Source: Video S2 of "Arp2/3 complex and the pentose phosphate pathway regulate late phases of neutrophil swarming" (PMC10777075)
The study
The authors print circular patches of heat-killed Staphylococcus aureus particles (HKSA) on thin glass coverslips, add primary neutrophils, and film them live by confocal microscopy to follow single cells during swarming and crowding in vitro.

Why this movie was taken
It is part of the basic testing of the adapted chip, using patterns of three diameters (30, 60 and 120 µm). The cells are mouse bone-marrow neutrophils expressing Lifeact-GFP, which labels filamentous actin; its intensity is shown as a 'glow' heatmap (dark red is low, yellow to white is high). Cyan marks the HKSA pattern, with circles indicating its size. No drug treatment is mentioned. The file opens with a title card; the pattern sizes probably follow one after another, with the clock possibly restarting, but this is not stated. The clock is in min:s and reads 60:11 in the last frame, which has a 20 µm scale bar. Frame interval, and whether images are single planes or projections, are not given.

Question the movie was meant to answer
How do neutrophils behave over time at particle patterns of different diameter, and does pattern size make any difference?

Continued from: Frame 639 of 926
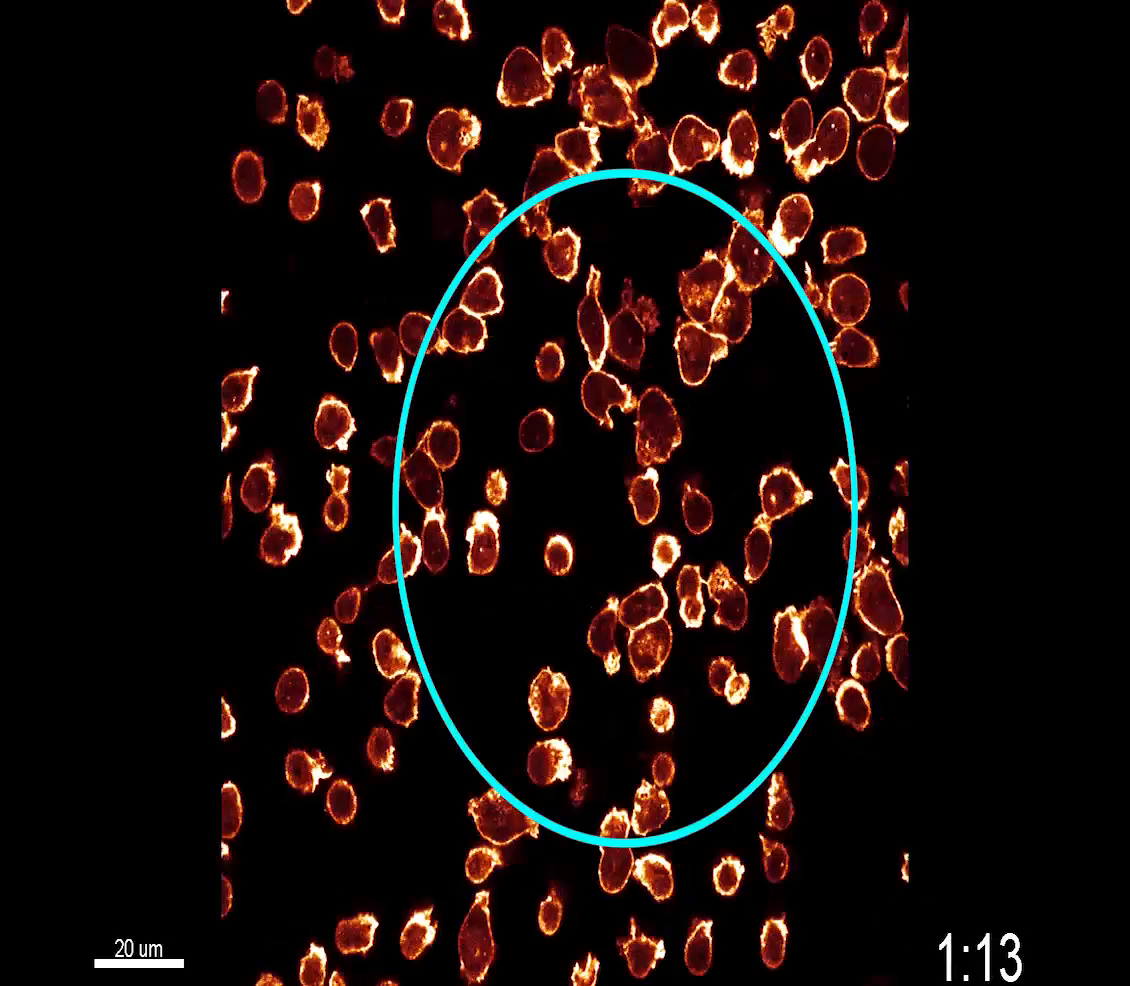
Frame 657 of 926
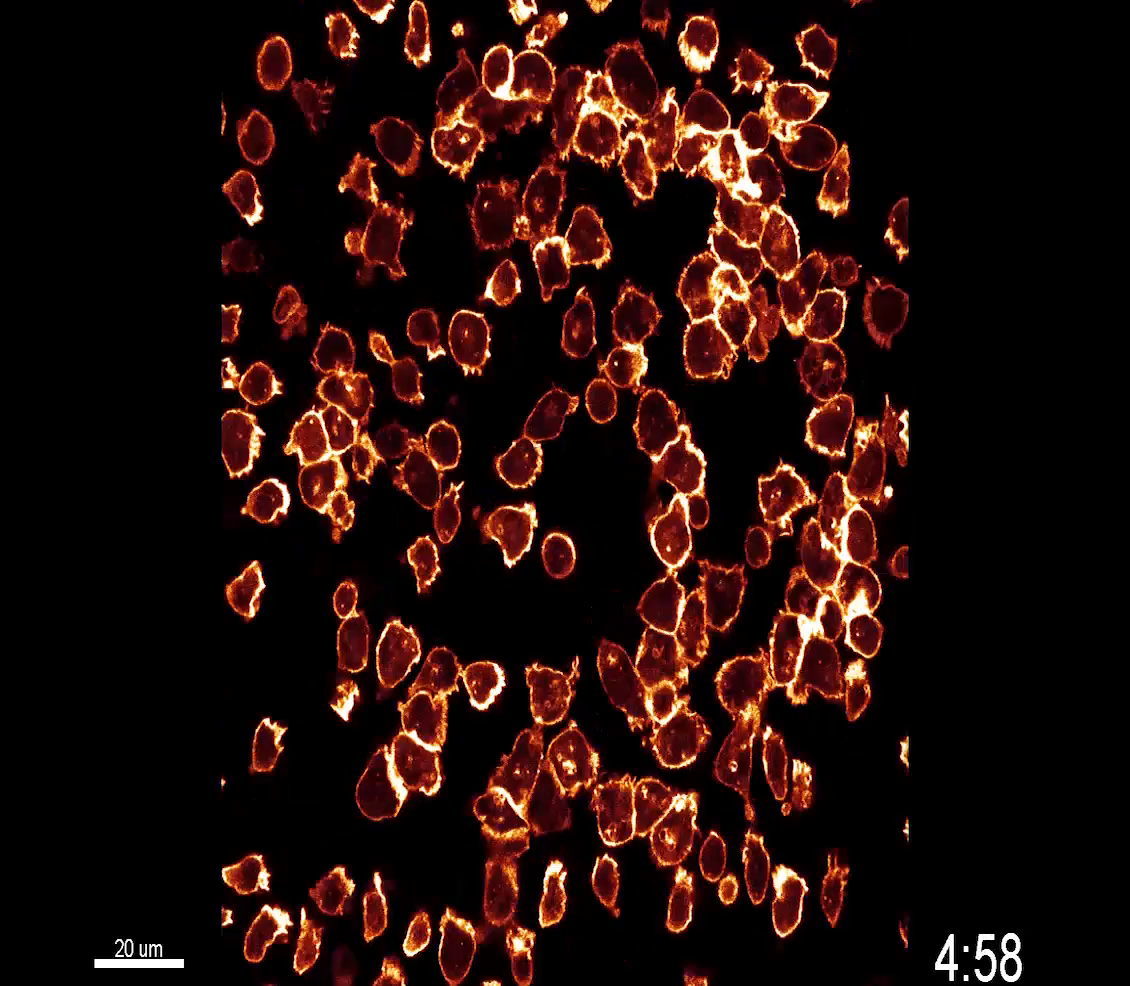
The neutrophils on the 120 µm disc are linking scattered foci into chains and arcs, rising from about 45 to roughly 60 on-target cells. A crescent now spans the upper and right borders, a column of cells runs through the disc's right half, and much of the left-centre stays bare. So rim accumulation is building alongside the internal seeding I stressed. About seven cells also packed together beside the left edge of the outline shown earlier. That outline measures only about 103 µm against the scale bar, short of the nominal 120 µm, so this group may sit on bacteria at the true border and need not reflect gathering without them.

At the lower-left border, one neutrophil turned an actin-rich edge toward its neighbour at 3:43 and pressed against it by 4:58. The upper-right flare peaked at 3:43, then retreated to fewer contacts, although the widespread mottling then may partly reflect focal height. One lower cell acquired internal actin rings, possibly phagosomes or macropinosomes. A small, round central cell barely moved throughout, so recruitment and activation are uneven.

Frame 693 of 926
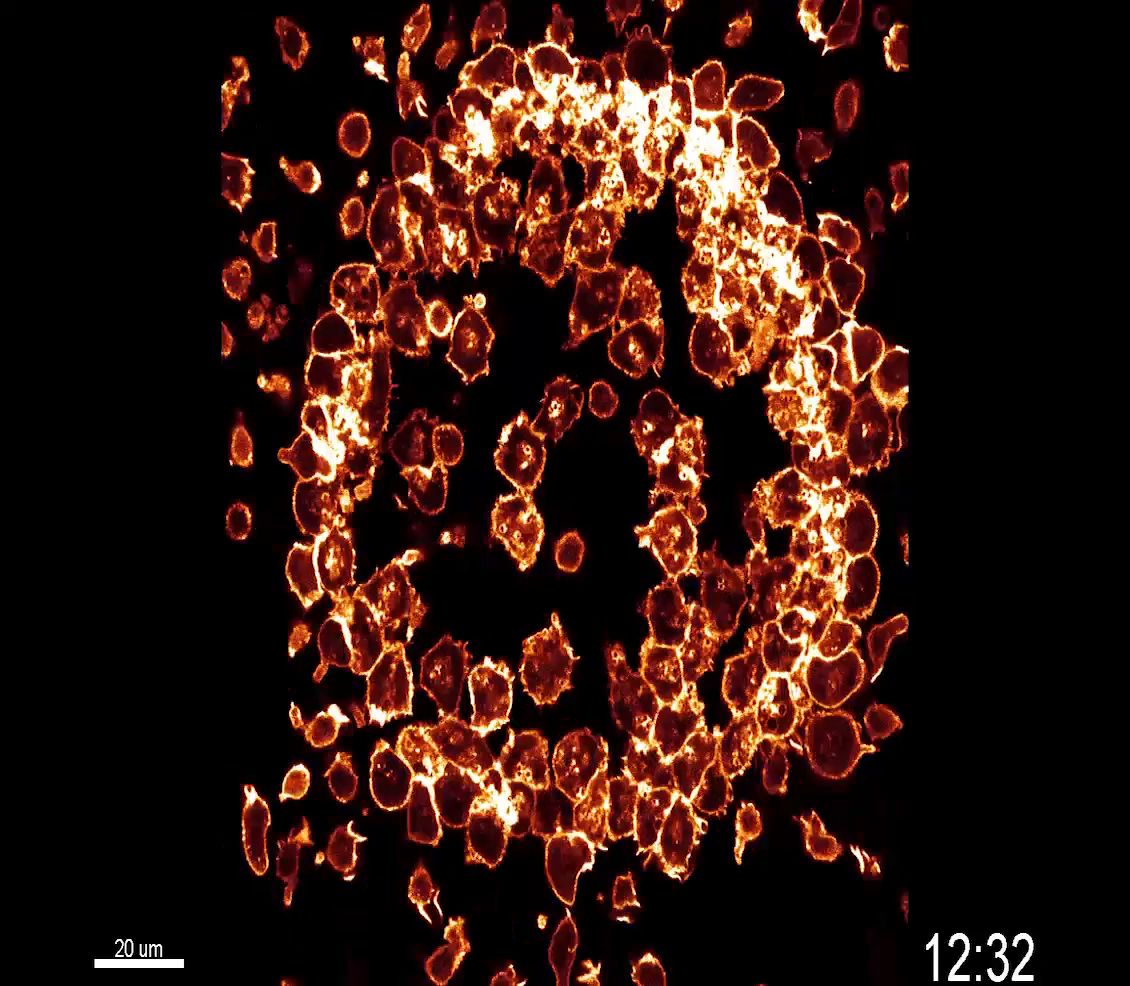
The neutrophils have built a continuous rim around the 120 µm disc, while its interior stays sparsely occupied. By about 8:45 recruits had joined the left and lower clusters into the ring, and by 12:32 well over 100 cells were on target, several deep above and on the right. The internal seeds hardly grew, so rim capture now dominates as on the 60 µm disc, but the wide centre is still open at 12:32. The ring is about 130 µm across, wider than the outline shown at the start, and includes the left cluster; the bacterial border therefore probably lies under the ring, beyond that outline.

F-actin spread from upper-right contacts into a bright mesh, just inside smooth, dim border cells. Isolated interior cells are instead spiky all round and many hold small actin rings or spots, perhaps phagosomes or podosome-like adhesions. Free cells look smaller at 12:32 than a step earlier, so a section nearer the glass probably exaggerates both the mesh and the rings. Since interior cells probably touch bacteria too, the strongest flare seems to need crowding as well, although overlapping cells may add signal. One round central cell remains inactive.

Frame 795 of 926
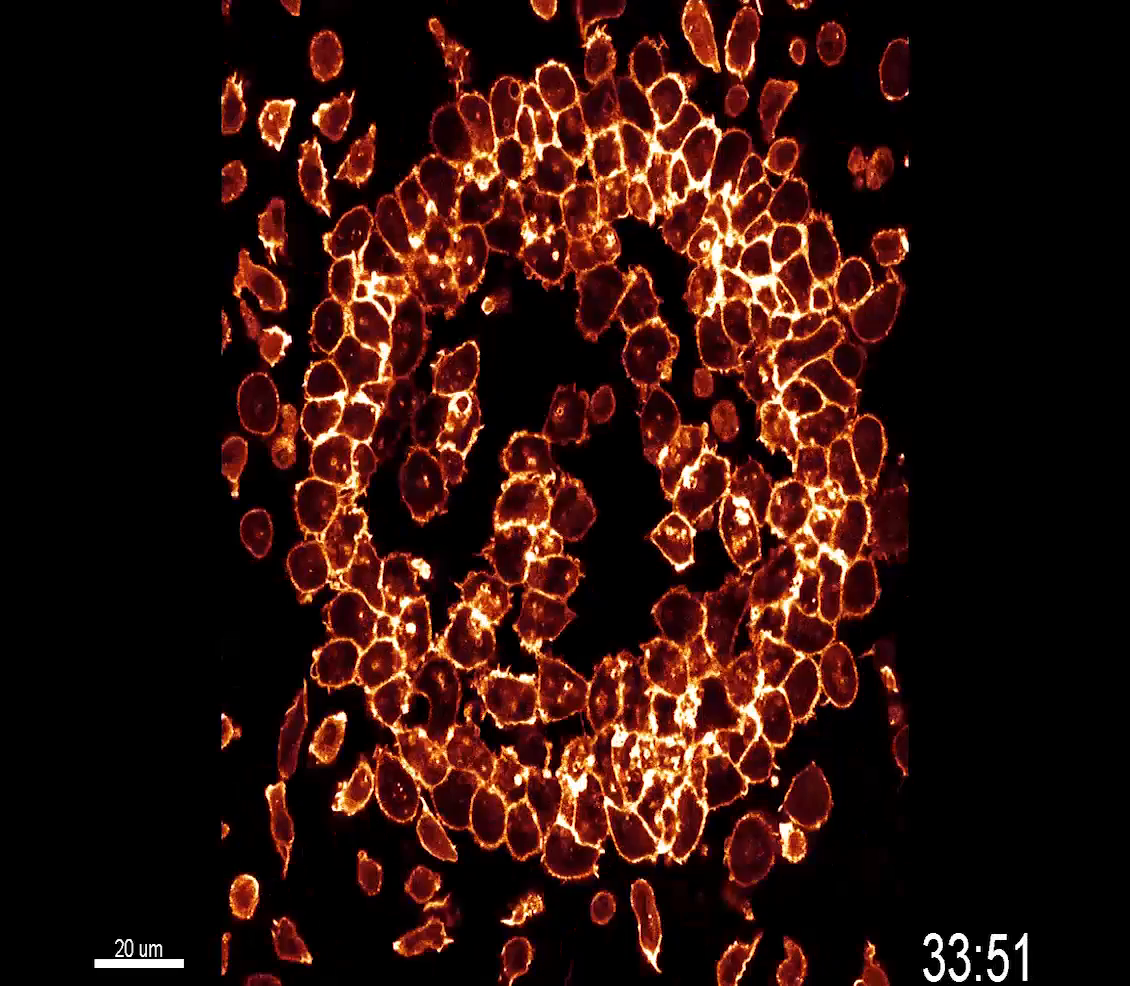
The neutrophils have stalled as a thick rim instead of closing over the 120 µm disc. The outer and inner edges moved little from 12:32 to 33:51, although free cells still crawl outside, whereas the 60 µm centre filled by 8:44. Rim cells are probably held by adhesion to bacteria or neighbours, and may lack a clear inward cue.

Inside, separate cells gathered instead. Three met by 22:35 with intense F-actin at their contact, more joined by 26:21, and the junctions thinned by 30:06 as the group became a column reaching toward the lower rim. This refines my view that strong flares need crowding: contact among a few cells appears enough. A left interior cell became intensely bright at 22:35, held a several-micrometre actin ring a step later, and still holds it at 33:51.

The rim's mesh gave way to polygonal outlines by 18:48, returned by 22:35-23:50, then came and went. Free-cell outlines enlarged as it faded and shrank as it returned, so these rim-wide swings mostly report focal height, not synchronous actin bouts; interior rings and spikes swing with them. The lower-left flare, however, moved between contacts before fading by 30:06, which suits real local remodelling.

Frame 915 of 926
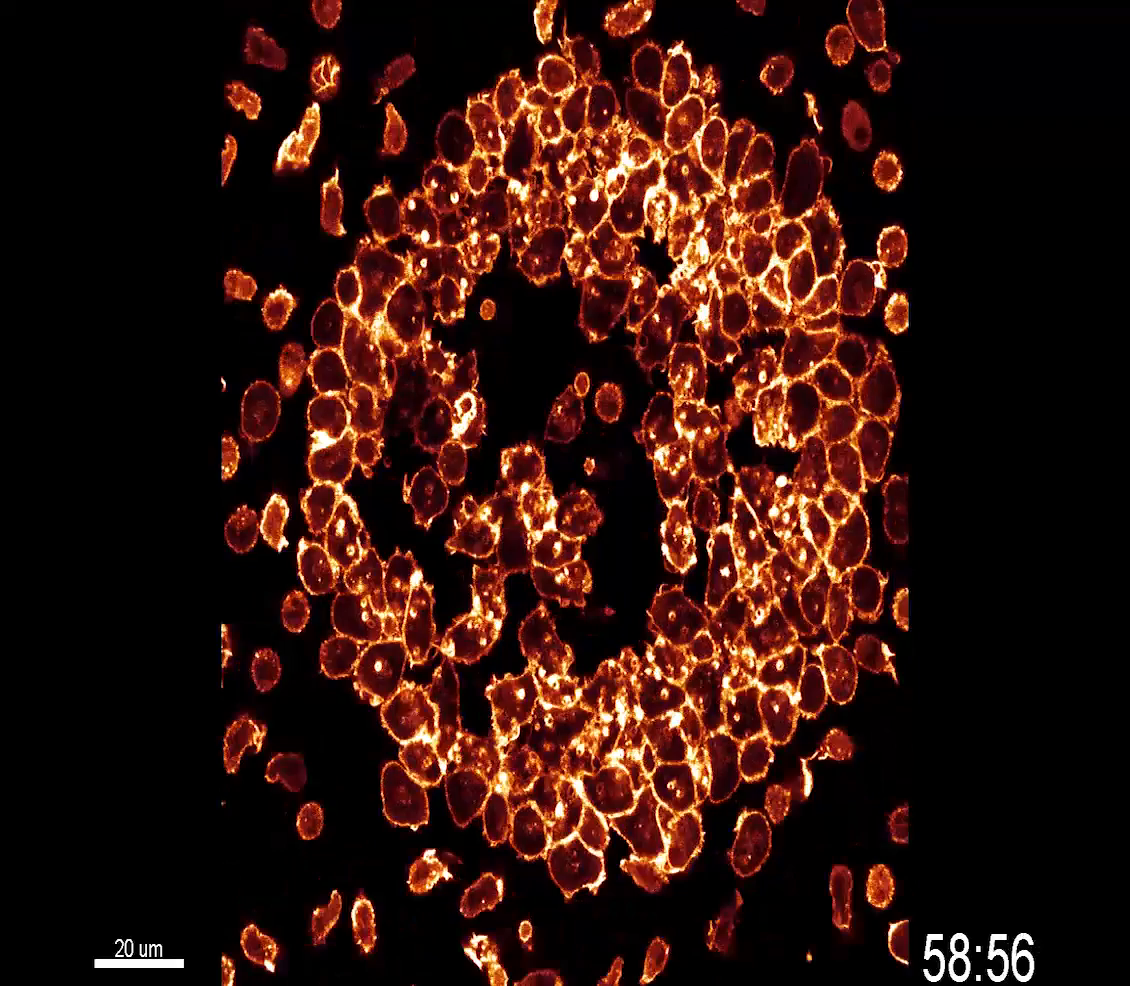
The neutrophils still leave the centre of the 120 µm disc open at 58:56, but the rim was not fully stalled as I suggested. On the right, interior clusters and rim cells have closed most of the gap between them, thickening that side, while the outer edge has expanded only slightly. The central group remains a small aggregate, tied to the lower-left rim by a few cells. Local adhesion probably now outweighs any shared inward cue.

Continuous contact mesh has thinned, leaving compact F-actin spots and small rings within inner rim cells more conspicuous. Many of these were already present at about 31 min, so this is a modest shift. They filled the inner rim most strikingly at 45:10, but that was a single view and both mesh and spots fell back a step later, as a brief dip toward the glass would produce. Maturing phagosomes, macropinosomes or adhesion structures could explain the spots; no contents are visible. The left interior cell has kept its bright ring since about 24 min, too long for a simple phagocytic cup. Outer cells remain large, smooth and intact, arguing against widespread lysis.

Thus the smaller discs were covered, whereas the largest held more cells but stayed ring-shaped; limited cell supply or fading guidance could explain that.

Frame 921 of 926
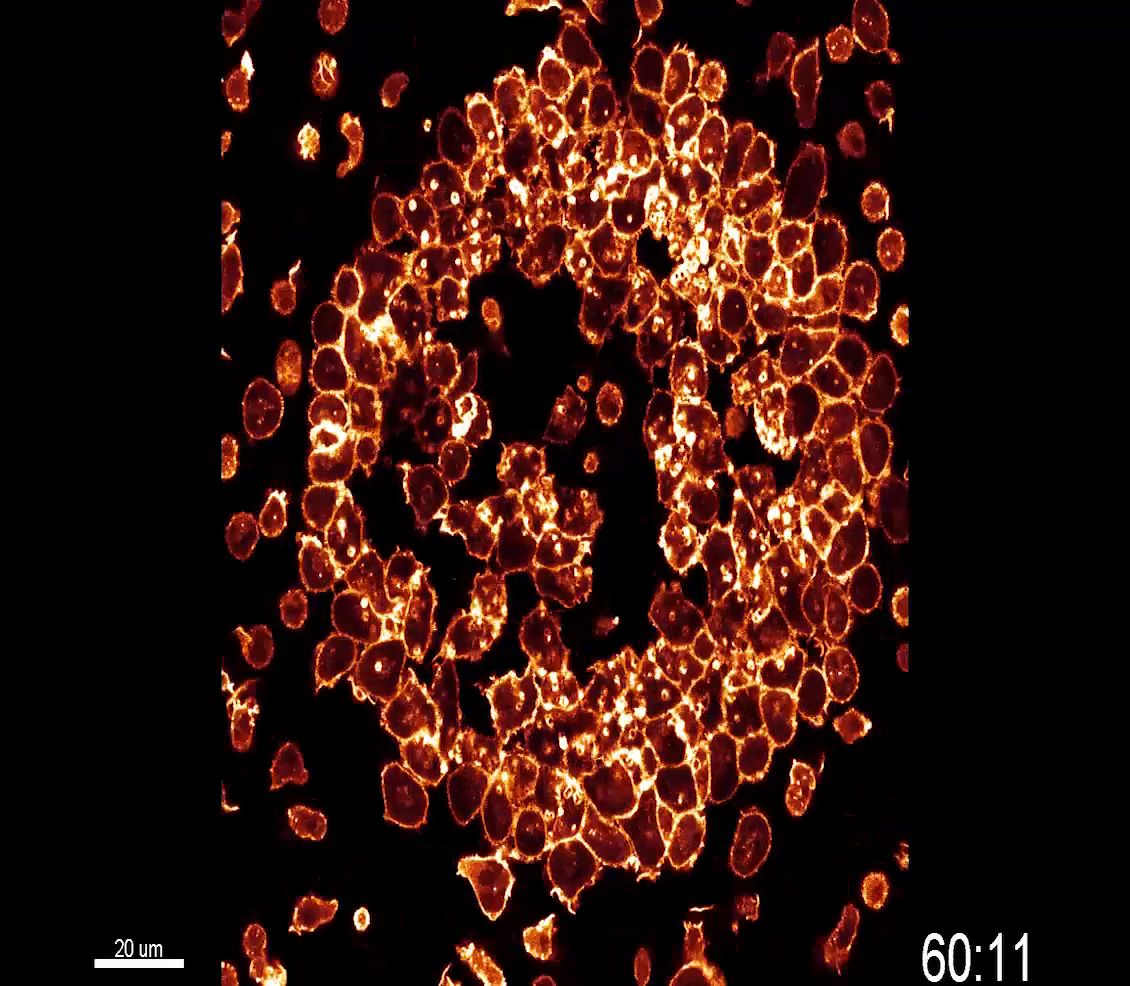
Neutrophils on the 120 µm disc remain arrested while those outside keep crawling, so the open centre does not reflect a general loss of motility. Between 58:56 and 60:11 most rim and interior cells kept their neighbours, whereas many free cells shifted by about a cell length or changed shape. One ruffled neutrophil now touches the lower-left outer margin, but the central gap is unchanged. Motile cells are still available, which weakens limited supply as the whole explanation. Adhesion and lost inward guidance remain likely, though unproven.

Local actin stays dynamic within this fixed layout. At the left border, an F-actin wedge between two cells became a thick ring within one step, while contacts near the lower rim thinned. The ring's dark interior is several micrometres wide, large for one *S. aureus*, so a neighbour's lobe, macropinosome or bacterial clump is more plausible. Compact spots and the long-lived left interior ring persist, and uptake remains unproven.

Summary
Neutrophils crawled toward dead-bacteria discs, arrested and packed together, probably through chemoattractants and adhesion. Each disc has its own clock.

- 30 µm: about five cells at 0:00 and seven at 2:28 became roughly 20 by 22 min, then recruitment plateaued. A newcomer's contact flared at 4:58. Deep F-actin was intense from about 27 to 38 min and had largely dispersed by 40:06.
- 60 µm: cells entered front-first from all sides. Their ring closed inward, leaving a slit at 6:14 that was filled by 8:44. Early flares marked newcomers driving into the pack. Core F-actin was high from about 9 to 26 min, then declined. An apparent lull at 17–19 min probably reflects a higher focal plane. The cluster settled at 60–70 profiles, with actin mainly at cell borders.
- 120 µm: scattered internal foci and a growing rim were visible by 4:58, and the rim was continuous by 12:32. The right side later thickened, but the centre remained open at 60:11. Compact actin spots and rings became more conspicuous as the contact mesh thinned.

Brief flares suit squeezing or engulfment, but uptake was never resolved.

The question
The movie answers this partly. Neutrophils approached, arrested and crowded at every size, and larger discs held more cells: about 20, 65 and 200. The increase is less than proportional to nominal area, most clearly from 60 to 120 µm, where the centre stayed open. The 60 µm disc filled within nine minutes of its clock (frames 395–409). The 120 µm disc was seeded internally (frame 657) yet stayed ring-shaped (frame 921). The 30 µm evidence is in frames 111–341.

Size is therefore associated with cell number and coverage. Causation is not established: one disc per size is shown, first contact was missed, and cell density, bacterial coating and focal height may differ. The drawn outlines measure about 26, 44 and 103 µm against the scale bars, so true target areas are uncertain; by those outlines, 30 to 60 µm is not clearly less than proportional.

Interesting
1. *Arrest at the rim.* The 120 µm centre stayed open while free cells still crawled outside. Early arrivals may be held by adhesion while inward guidance is lost. Uneven coating is possible: a companion 3D recording shows patchy bacteria, with neutrophils there also filling the edge before the centre. I am sure of the gap, but not its cause. Quantify bacterial coverage, vary cell density, and block Mac-1 integrin or LTB4 signalling.

2. *A long actin episode, sampled at changing depth.* On 60 µm, core F-actin outlasted recruitment and then fell. Its rises and falls within the episode track the size of free cells, and the companion 3D recording places the strongest actin near the glass, so repeated bouts are not established. I am confident of the later decline. Use fast z-stacks with a membrane dye, and compare bacteria with non-ingestible adhesive patterns.

3. *Late spots and lasting rings.* Compact F-actin dots the inner rim, and one left interior cell kept a ring from about 24 to 60 min. Similar rings appear in neutrophils on the bacteria in a companion recording, only some with a labelled particle visible inside. Phagosomes, podosome-like adhesions or enclosed neighbours could explain them. The structures are clear, but their identity is uncertain. Use pH-sensitive bacteria, vinculin labelling and mixed-colour neutrophils.

